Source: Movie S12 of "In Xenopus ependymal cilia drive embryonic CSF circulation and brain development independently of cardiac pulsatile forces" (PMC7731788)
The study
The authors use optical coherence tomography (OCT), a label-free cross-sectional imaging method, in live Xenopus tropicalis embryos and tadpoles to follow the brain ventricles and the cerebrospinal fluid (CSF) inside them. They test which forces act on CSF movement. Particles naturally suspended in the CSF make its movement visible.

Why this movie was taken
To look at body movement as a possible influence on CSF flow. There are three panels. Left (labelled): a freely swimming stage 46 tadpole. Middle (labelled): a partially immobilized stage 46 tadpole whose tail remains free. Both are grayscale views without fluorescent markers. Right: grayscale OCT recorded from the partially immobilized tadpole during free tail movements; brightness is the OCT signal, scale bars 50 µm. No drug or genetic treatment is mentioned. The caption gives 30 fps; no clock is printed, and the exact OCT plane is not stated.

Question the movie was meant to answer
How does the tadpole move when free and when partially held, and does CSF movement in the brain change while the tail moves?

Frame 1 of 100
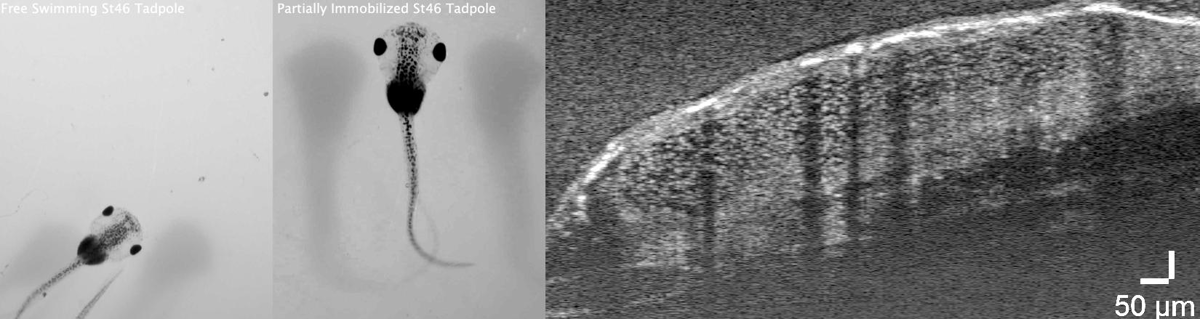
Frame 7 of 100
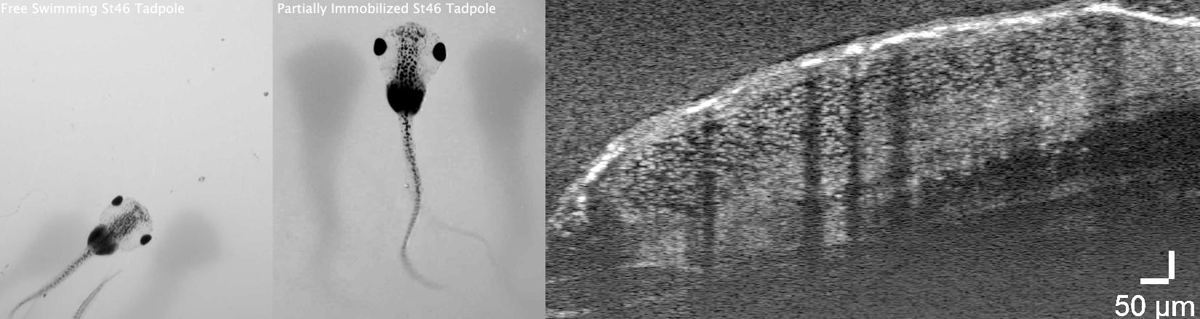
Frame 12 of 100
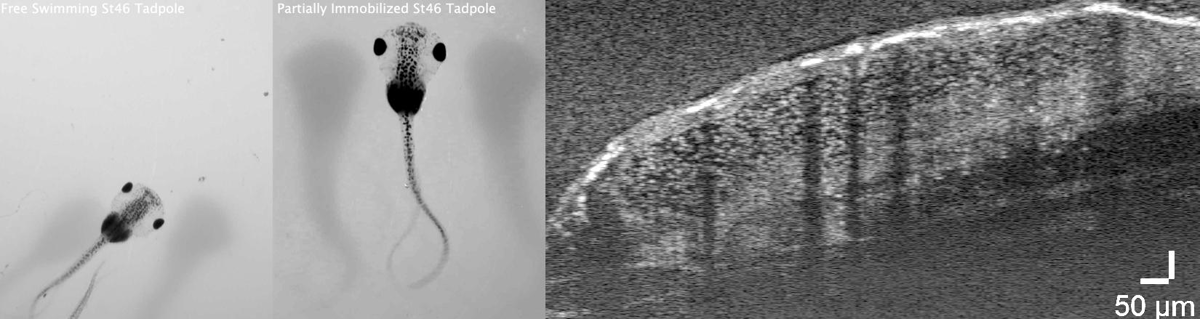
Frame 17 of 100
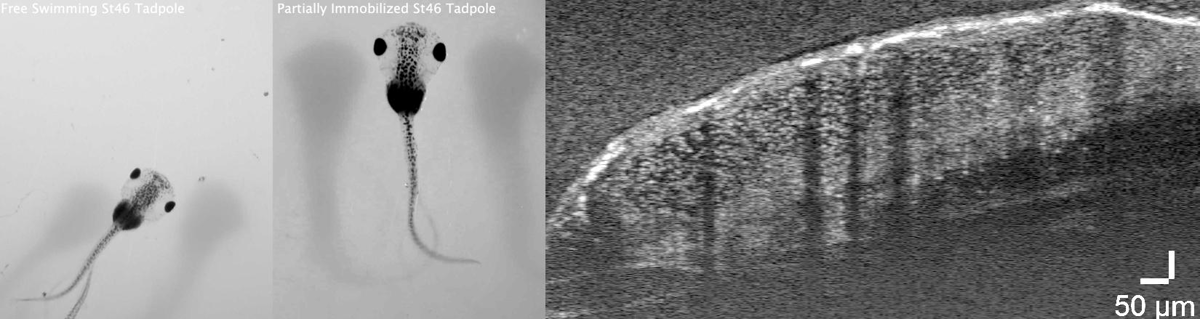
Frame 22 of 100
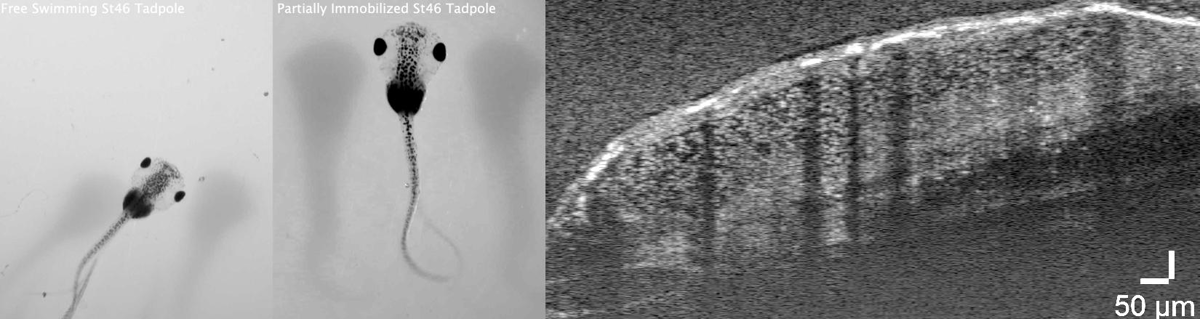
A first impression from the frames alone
The dorsal midbrain stream may slow and speed up repeatedly, roughly every 20-25 frames. The frame-by-frame notes give slow phases near frames 7, 31, 51-56 and 77, with faster rostral flow near 22 and 66 and a clear rostral stream around 41. If real, the stall is the deepest of several recurring slowdowns about 0.7-0.8 s apart at the stated 30 fps. Inference: this is much slower than the visible tail alternation and is a plausible range for a cardiac or other slow rhythm. Established knowledge: heartbeat contributes to CSF movement in zebrafish larvae. The hindbrain floor shows no comparable stops, so slow midbrain flow might reveal a weak pulsatile component that strong ciliary flow hides. Aliasing of a faster tail-driven pulse to a slow apparent rhythm is also possible. Only three or four cycles are present, and speeds are interval averages.

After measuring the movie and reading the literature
Midbrain fluid jerks, stalls and surges unevenly
In one head-held tadpole, the forward fluid stream in the midbrain first jerks back and forth about six times a second, then stalls and surges about twice, which is too few cycles to call the regular slow rhythm that was suspected.

What cannot be tested comes first. There is one tadpole and one 100-frame recording, without a simultaneous tail or heart trace. The suspected regular slow rhythm failed the red-noise test in the clean part of the record (p 0.26). What follows is what is seen, then what is inferred.

The midbrain ventricle carries two opposed streams, rostral along the roof and caudal along the floor, as the paper describes. The reader suspected that the roof stream slows every 20-25 frames. Two of its four named slow phases (51-56 and 77) are real; those at frames 7 and 31 are not.

For the first 42 frames the stream jerks forward and back about every five frames, eight times, near 6 Hz at the stated rate (shuffle p 0.004; autocorrelation 0.67). The velocity swing is twice the mean speed, so flow briefly reverses, though displacement is only about 1 µm. The vortex core moves in phase. Tissue moves at the same period about nine times less, and subtracting its rostro-caudal motion barely changes the signal. The hindbrain floor carries a same-phase signal about seven times smaller (p 0.047); the ventral stream and third ventricle are suggestive only. The oscillation then fades.

After that the stream stalls at about frames 50-58, surges at about 65, slows at about 73-82 and surges near 91; a kymograph shows particles halting and running on. When the roof stream stalls, the floor stream runs faster caudally (0.90 against 0.45 px/frame during surges). Both streams therefore shift the same way, which suggests displaced fluid rather than failing cilia, although a tilt of the imaging plane is not excluded.

Controls limit the claim. In eight recordings without a described free tail, 1 of 44 windows had a weak peak near this frequency, as chance would give. Slow reversals are absent in S1 and in S11 before drug, but appear in the poorly correlated S8 traces. S5 has two stall-and-surge events in which the brain itself jerks.

Cause is inferred. Head-fixed Xenopus larvae beat their tails at 6-10 Hz, which fits the fast part; but the tail in the middle panel peaks at other frequencies, and that clip may not be simultaneous. The heart is not well supported, yet a tissue peak lies close to the slow frequency, so it is not excluded.

The paper reports no pattern change with a free tail, and its summary figure says no visible pulsatile flow at this stage. Its maps and medians would not show changes this brief. Zebrafish contraction-driven CSF flow is the nearest known result. This is a candidate new case of a known kind, in one animal. Simultaneous tail and OCT recording above 100 fps, with and without neuromuscular block, would decide.

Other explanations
Cardiac slow rhythm (0.12): the paper's heart-ablation figure shows unchanged median flow. Tissue has vertical peaks at 0.05 and 0.09 cycles/frame; 0.05 is only one spectral bin from the fluid's 0.04, so a link is not excluded. S8 gave no usable heart rate.

Buccal or respiratory pumping (0.12): about 0.8 s would be plausible; no pixel evidence, two cycles only.

Reader's sampling of the 5-frame oscillation at 1-3 frame intervals: about 0.9 as the source of the frame 7 and 31 "slow phases"; it cannot explain the 50-58 stall, seen at every frame.

Camera aliasing: may relabel the 6 Hz part (for example 24 Hz); unlikely for the late swing, when the fast part is gone (0.05).

In-plane head motion (0.05): subtraction leaves the slow trace unchanged (r 0.99). Out-of-plane motion moving the section within the vortex (0.15): untestable in one plane, and it could explain why both streams appear to shift together.

Splice or repeated frames: midbrain speckle is continuous across every frame pair.

Slow change in ciliary drive (0.1): would slow both streams; instead the ventral stream speeds up during dorsal stalls.

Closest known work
Nearest opened paper: PMC6989091 (opened by keyword), zebrafish central canal: muscle contraction gives a transient fast CSF flow followed by a slower counter-flow (204 contractions, 22 embryos); it cites Olstad 2018 for massive transient ventricular flow with contraction (Olstad itself not opened). Same: movement-linked transient CSF displacement. Left as new: Xenopus, midbrain ventricle, an oscillation at a swim-like frequency, and only as a candidate because the link to the tail is untested here.
PMC7731788 (source, opened): same movie; reports no pattern change with body movement.
PMC3350447 (opened by keyword): Xenopus laevis bead flow, dorsal rostral and ventral caudal in the aqueduct; no time modulation in the passages read.
PMC6470164 (opened by keyword): earlier OCT flow fields; no oscillating ventricular flow in the passages read.
PMC6216112 (opened by keyword): head-fixed tail-beat rate; no CSF.
PMC9276781 (abstract only): alligator intracranial CSF pressure oscillates with locomotion, about 16 times the cardiac pulsation.
PMC8301399 (abstract only): snake CSF dynamics change with body movement.

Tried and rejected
Came out against the finding: red-noise test of the slow period in frames 43-99 (p 0.26) and after notching; 2 of the 4 named slow frames fail.
Came out against my reading: middle-panel tail frequency does not match 0.20; ventral stream and third ventricle 5-frame amplitudes not significant (p 0.08, 0.12); hindbrain roof shows no matching signal (p 0.21, opposite phase, split-half r 0.16); slow reversals also occur in the noisy S8 traces; S1 has one weak window near 0.225.
My first wording that the hindbrain was "almost unchanged" is narrowed: its floor shows a small same-phase signal.
Not usable: S8 cardinal-vein heart rate (no clear peak); smoothed tissue-fluid lag correlations (two or three cycles); S5 stalls as a repeat, because tissue moves with them.
Not possible with these files: simultaneous tail trace, paralysed control, second free-tail animal, longer recording.

